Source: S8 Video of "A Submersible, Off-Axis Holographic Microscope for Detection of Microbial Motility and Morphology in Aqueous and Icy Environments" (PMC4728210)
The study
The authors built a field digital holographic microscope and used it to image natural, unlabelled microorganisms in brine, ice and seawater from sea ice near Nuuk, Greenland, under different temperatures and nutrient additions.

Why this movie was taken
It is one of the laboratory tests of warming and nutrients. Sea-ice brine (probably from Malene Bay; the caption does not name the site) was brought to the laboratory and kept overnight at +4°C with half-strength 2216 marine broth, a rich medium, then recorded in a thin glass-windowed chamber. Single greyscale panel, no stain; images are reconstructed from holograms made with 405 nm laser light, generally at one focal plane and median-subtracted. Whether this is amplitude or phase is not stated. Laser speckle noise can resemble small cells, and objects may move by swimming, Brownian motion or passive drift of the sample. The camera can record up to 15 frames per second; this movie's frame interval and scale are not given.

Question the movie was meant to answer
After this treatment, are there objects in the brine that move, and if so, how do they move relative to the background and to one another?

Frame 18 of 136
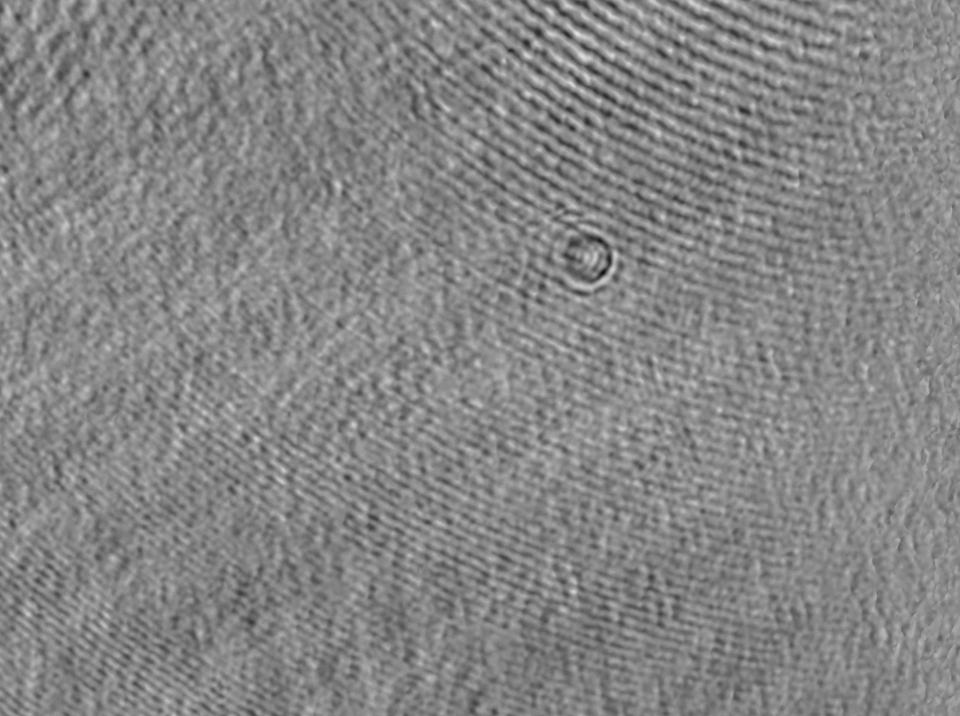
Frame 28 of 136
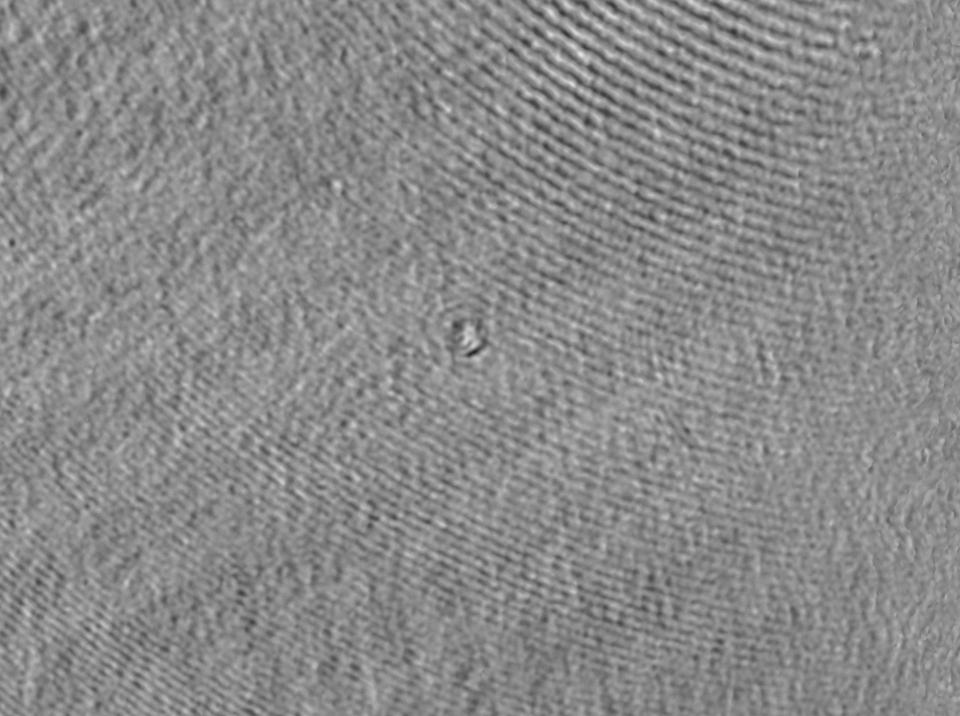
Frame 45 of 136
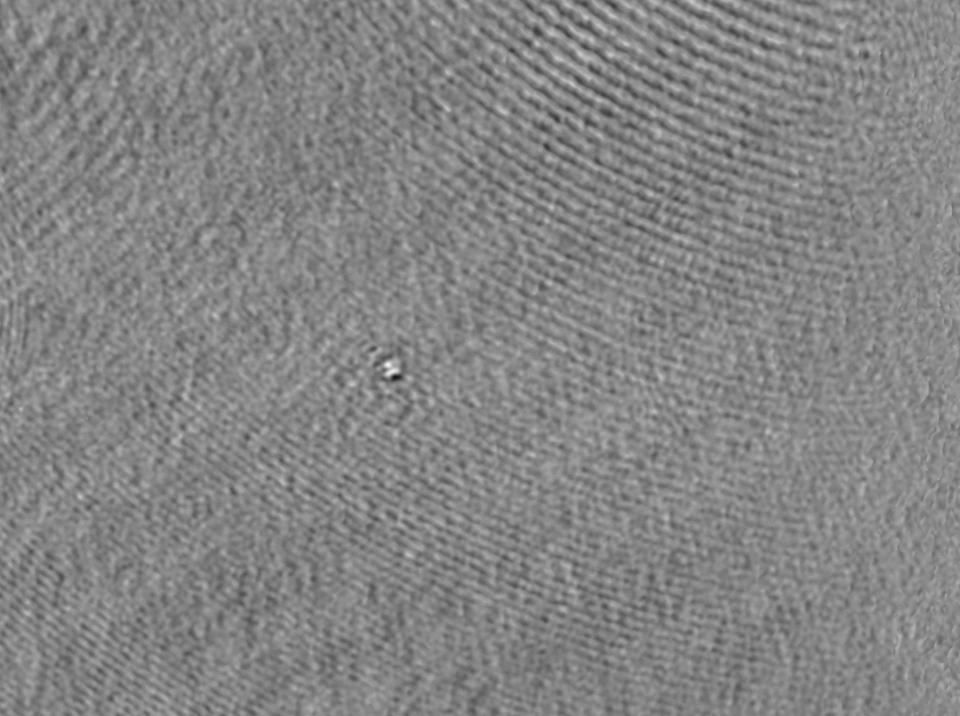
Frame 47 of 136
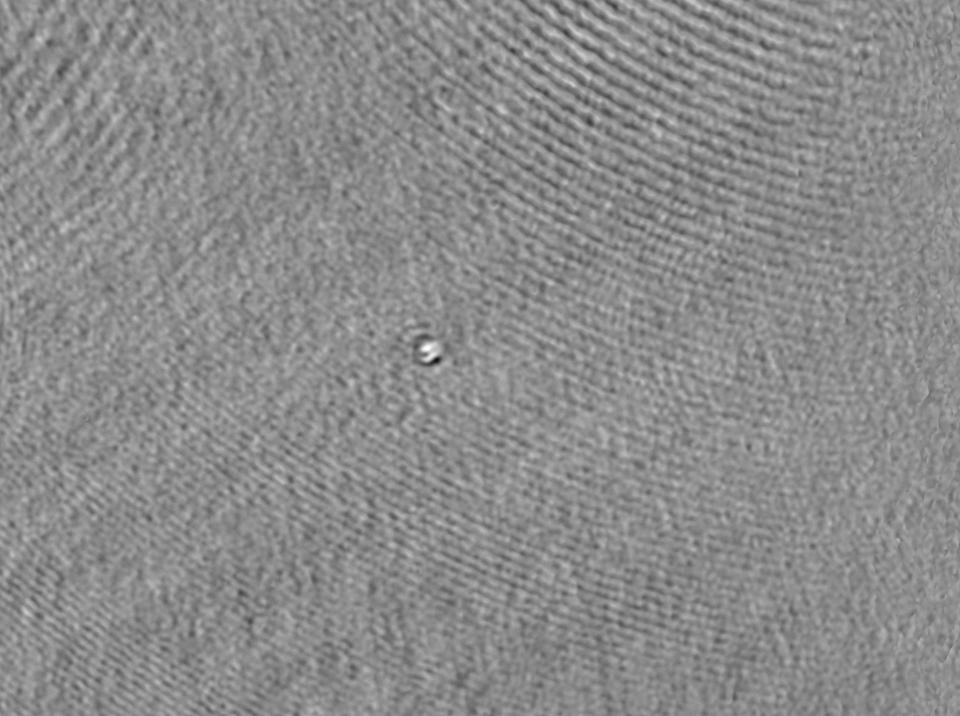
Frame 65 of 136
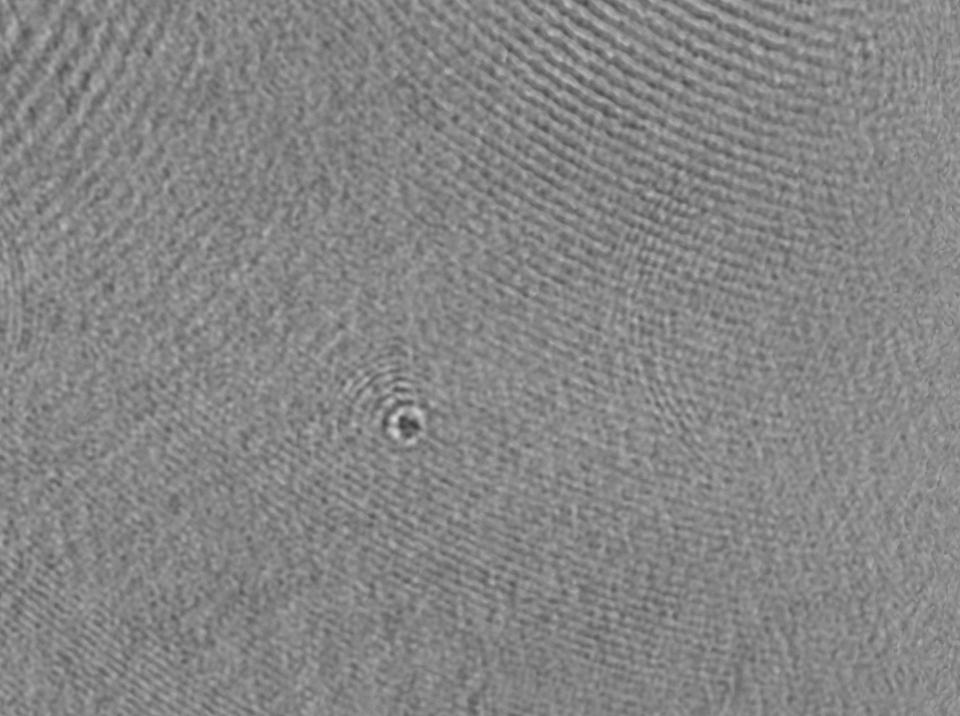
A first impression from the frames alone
Turns come in pairs: a near-180 degree reversal opens a short run, and a wider-angle turn ends it, resembling run-reverse-flick. The notes treat each turn separately. In order, the turns at about 16, 41, 48, 67, 98, 103, 116 and 122 leave runs of roughly 25, 7, 19, 31, 5, 13, 6 and at least 14 frames. Short runs (41-48, 98-103, 116-122) are each followed by a longer one. From the angles in the notes, the turn opening each short run is closer to a full reversal (almost 180, about 155-160, about 165 degrees) than the turn ending it (about 130, 140, 155 degrees). In other work, singly flagellated marine bacteria back up along their path, then reorient by a flick when forward swimming resumes. That would predict this inequality and give a guess at which runs are forward. Cautions: there are only three pairs, in projection, and the last difference is within measurement error. The alternation breaks at 67, where a long run follows a long one, unless a turn in depth was missed. A protist with two gaits remains possible.

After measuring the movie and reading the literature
Sea-ice swimmer mostly alternates reversing and swerving
In one microbe swimming in nutrient-fed sea-ice brine, near-straight reversals and wider swerves alternate for 9 of 11 turns by a robust count (three of the eleven visible mainly as changes in out-of-focus rings), while the remaining two turns change rank with the method used.

Some marine bacteria with one polar flagellum swim forward, back up along the same line, then swerve ('flick') as forward swimming resumes. The first reader suspected this cycle in one cell from sea-ice brine, from three short runs whose opening turn looked sharper than their closing turn. The test it needs, true 3D angles from the holograms, cannot be run here, and one of its three pairs does not hold firmly.

In the plane, two pairs are clear (173/140 and 169/149 degrees). The third, at 97/103, is 160/152, within error, beside a stall and a double-length jump. The eight in-plane turns do not alternate in strict order.

The cell's defocus rings add information. Their radius swells and shrinks, and their centre flips from bright to dark as the cell crosses focus. They show three further turns, near 9, 19 and 81. The last sits where the reader's alternation broke: the cell approached focus and then receded, while its in-plane heading bent only 20 degrees. With depth scaled to make speed most uniform, line fits give 119, 169, 101, 171, 123, 162, 58, 163, 103, 165 and 142 degrees, 11 of 11 alternating. Automated segmentation agrees for nine turns, but whenever depth is included it reverses the order at 97/103. I therefore keep 9 of 11. The three extra turns were chosen after seeing the depth trace, and those at 9 and 19 share one depth and might be wall contacts.

A seawater cell in S4 shows the same alternation largely in plane: 97, 177, 108, 180, 85, 177, 88 degrees. That is seven of nine direction changes; two gentler bends do not fit. So both multi-turn cells that I tracked alternate, and two cells support no wider claim. Reversal-opened runs are short in S8 (mean 6.8 against 13.0 frames, five pairs, not significant) but not in S4.

The paper prints this track (Fig 8F) and the S4 track with arrows (Fig 7E) and calls the swimming classic zig-zag, without angles or a flick. The nearest paper opened, on V. cholerae, reports the same alternation with shorter backward runs; V. alginolyticus and Pseudoalteromonas haloplanktis also flick. What is left as new is a measured, partly depth-resolved example from one unidentified brine cell.

The alternating turns are seen. Their cause is not: no flagellum or body axis is resolved, and forward and backward are assigned only by analogy. Refocusing the original holograms for many cells would settle it.

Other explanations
1. Run-reverse with irregular reorientation, no hook flick, 18%. For: 2D turns at 97/103 nearly equal, automated order reversed there, S4 bends. Against: S4 swerves of 85-108 deg in alternate positions; swerves at 48 and 81 in S8.
2. Small flagellate or other protist with two gaits, 9%. For: body size unmeasured, ring patterns hide the body. Against: straight runs, path retracing, authors' classification as prokaryote.
3. Tracking, projection or frame-timing artefact producing the apparent alternation, 8%. For: duplicates, stalls at 32-34 and 95-98, fringe background, assumed depth scale. Against: estimators agree; most runs are 85-300 px against 1-5 px error.
Within any of these: contact with the chamber window could cause turns 9 and 19 (about 20%), as both fall at the same ring radius; retracing after the reversal at 15 would also explain the equal depth.

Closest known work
Nearest: PMC8478464 (opened), Vibrio cholerae in 3D: reversals (169+/-6 deg) and flicks (88+/-26 deg) alternate, consecutive flicks not observed, forward runs about 3.6x longer than backward. Same alternation and same direction of run asymmetry; differs in species, scale (23,062 tracks) and calibrated depth.
PMC4659942 (opened): ring-pattern 3D tracking; confirms run-reverse-flick in V. alginolyticus and the marine Pseudoalteromonas haloplanktis, and warns that a right-angle turn can look like 0-180 deg in projection. Same method idea; differs in cultured strains and calibrated depth.
PMC4640873 (opened): V. alginolyticus; forward-to-backward about 180 deg, backward-to-forward broad; similar forward and backward times, as in the S4 cell.
PMC3707849 (search result only): 3-step flick in V. coralliilyticus.
PMC4728210 (source, opened): same track, called zig-zag.
Left as new: turn angles and a depth cue for one uncultured cell from sea-ice brine; my searches found none for sea ice, but were limited to titles and abstracts.

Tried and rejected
Numerical refocusing of the amplitude image gave scattered depths and was discarded; ring index used instead. First estimator script returned nothing. Depth changes at 54 and 61-65 not counted as turns: heading continuous. Whole-run fits rejected because runs 1-15 and 81-97 contain bends or hidden turns. Automated segmentation confirmed 9 turns but contradicted the 97/103 order; kept as evidence against. Run-length tests not significant. S7 not counted as independent. S4 bends at 120 and 144 reported, not forced into the pattern. In the ring series, frames 54 and 115 were corrected by hand (near-focus sign/radius) and frames after 132 dropped because the cell nears the image edge.

